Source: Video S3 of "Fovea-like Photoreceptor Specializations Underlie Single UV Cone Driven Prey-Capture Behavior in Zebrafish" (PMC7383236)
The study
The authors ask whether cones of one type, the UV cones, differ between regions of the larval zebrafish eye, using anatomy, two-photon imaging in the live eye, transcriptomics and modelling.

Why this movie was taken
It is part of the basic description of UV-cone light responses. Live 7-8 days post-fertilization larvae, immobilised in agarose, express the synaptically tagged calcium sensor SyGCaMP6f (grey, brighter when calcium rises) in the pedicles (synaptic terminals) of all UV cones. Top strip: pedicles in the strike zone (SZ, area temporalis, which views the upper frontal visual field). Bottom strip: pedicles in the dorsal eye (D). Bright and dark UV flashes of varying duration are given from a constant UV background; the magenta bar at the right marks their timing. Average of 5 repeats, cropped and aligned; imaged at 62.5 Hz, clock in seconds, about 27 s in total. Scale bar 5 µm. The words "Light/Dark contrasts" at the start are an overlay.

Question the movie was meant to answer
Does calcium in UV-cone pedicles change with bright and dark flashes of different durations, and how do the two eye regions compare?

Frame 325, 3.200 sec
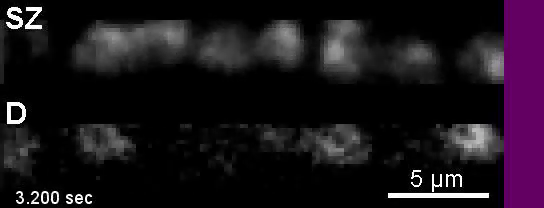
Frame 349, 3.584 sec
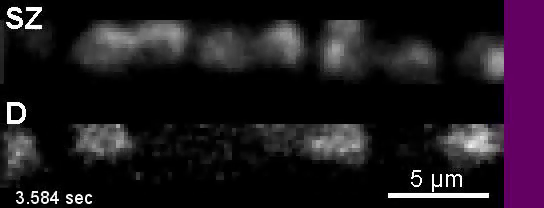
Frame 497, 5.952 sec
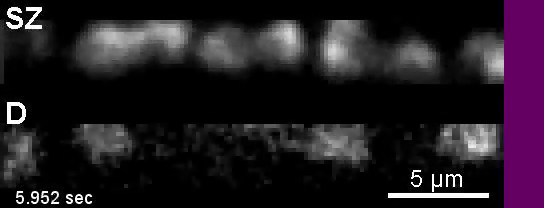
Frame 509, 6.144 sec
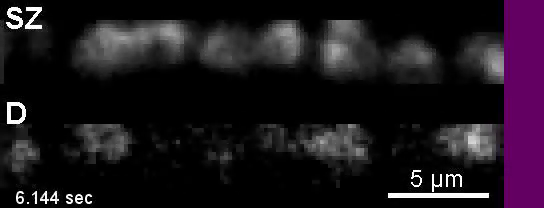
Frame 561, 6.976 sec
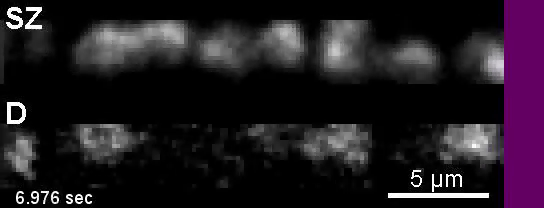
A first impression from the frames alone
Opposite light/dark bias in the two regions of one cone type. Seen: strike-zone pedicles lose up to about 44% of their SyGCaMP6f signal to the longest bright flash and gain about 15% in the longest darkness. Dorsal pedicles lose about 35% and gain at least 120%, with the display clipped. Both ratios are taken within a strip, so display gain cannot create them. The sign agrees with known cone physiology. Inference: the regions rest at different points on the voltage-calcium-sensor curve, or differ in feedback. Other work (PMC8318593) reports a raised calcium baseline and strong horizontal-cell feedback in strike-zone UV cones. This is the main result of the movie but probably already part of the study.

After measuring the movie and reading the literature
One cone type, two light/dark preferences by region
For the longest flashes, ultraviolet cones in the prey-spotting part of this fish's eye respond more to brightening while the same cone type in the upper eye responds more to darkening, which the paper itself reports and plots.

Do synapses of one cone type favour brightening in the strike zone and darkening in the dorsal eye? In this movie, for the longest flashes, yes. The cause is not testable here, and the paper already reports the result.

Seen: the 200-ms bright flash lowers strike-zone signal by 46-47% and dorsal signal by 36%; the 200-ms dark flash raises them by 18% and 124%. Light beats dark in 6 of 6 strike-zone regions of interest, dark beats light in 4 of 4 dorsal ones. Saturation hides dorsal rise rather than making it; gamma, motion and edge pixels do not remove the effect. All this is one averaged recording per region, so fish-to-fish variation rests on the paper's n of 29 and 23 cones.

Against a broader claim: the strike zone stays light-biased at all four durations (6/6 each), but dorsal pedicles are dark-biased in 3 of 4 at 100 ms (one of them a tie), 0 of 4 at 50 ms and 2 of 4 at 20 ms. Fig 3F shows the same crossing. Also, the bright step is 25-fold while the dark step only goes to zero; with symmetric steps the strike zone is roughly balanced (Fig 6G). 'Opposite' thus belongs to long flashes of this stimulus; the general result is a graded regional shift.

The whole-eye movie repeats only the dorsal half: 12 of 15 then 15 of 15 unsaturated dorsal pedicles are dark-biased. Just 2 of 14 strike-zone pedicles are unsaturated, and ventral pedicles are light-biased in 10 of 13, against the paper's plot.

Inferred: strike-zone synapses rest at higher calcium, with more room to fall. The paper's support is brightness live but not after fixation, a baseline-bias correlation of 0.85, and modelled expression differences. A later study with another sensor did not find the baseline difference significant. Sensor non-linearity may enlarge the effect and is untested. Horizontal-cell feedback, the reader's other option, fares poorly: blocking it leaves dorsal bias unchanged and does not abolish the regional difference (Fig S2e-f), though it speeds strike-zone recovery (Fig 4).

The nearest paper is the source: abstract, Results and Fig 3B-F contain this finding, and nothing new is left. The reader saw correctly; interest as a discovery is low.

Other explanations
1. Horizontal-cell feedback causes the bias (reader's second option). Against: with CNQX dorsal DLi is unchanged and DLi near SZ moves up, so the regional difference stays or grows (Fig S2e-f, n=4 fish, 417 cones). That used another stimulus, so it is not a direct test here. Feedback does slow SZ recovery (Fig 4E-F). About 5%.
2. Sensor non-linearity: near-ceiling SyGCaMP6f compresses the SZ rise, cooperativity exaggerates the dorsal rise. Needs a higher SZ baseline, so it enlarges rather than replaces the best explanation. Fits the steep dorsal growth from 50 to 200 ms dark (1, 19, 83%). Named in the paper for amplitude curves. Untested; about 15% that it makes most of the size.
3. Display gain, gamma, clipping, motion: rejected for the main movie; <2%. Not rejected for S5.
4. Stimulus asymmetry: light steps are 25-fold (2.4e4 to 6e5), dark steps go to 0. Cannot make the regions differ, but sets where zero bias falls: with symmetric 50% steps SZ DLi is about 0 (Fig 6G) and about -0.3 in Fig S2e control.

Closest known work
PMC7383236 (source; opened): same finding with population statistics, baseline, expression and CNQX; nothing is left as new. PMC8318593 (opened): restates the light/dark regional difference and raised acute-zone baseline and adds ribbon-release differences; its own jRGeco1b baseline difference was not significant, which is evidence against treating the baseline as settled. PMC7416113 (abstract only): regional asymmetry in ganglion cells, not cones.

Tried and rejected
Clipping, gamma, motion and core-pixel tests did not remove the effect. Smoothed-peak ratios for short flashes are unreliable in the noisy dorsal strip (50-ms index mixed, -0.12 to +0.61), so fixed-window counts were used. First S5 pass included off-ring spots and a poor background and was replaced by checks. Not pursued: SZ rises more to 50 than 100 ms dark (6.3 vs 4.6%), partly one pedicle; dorsal overshoot of 8% after the long bright flash, on a baseline that is low before the first flash.

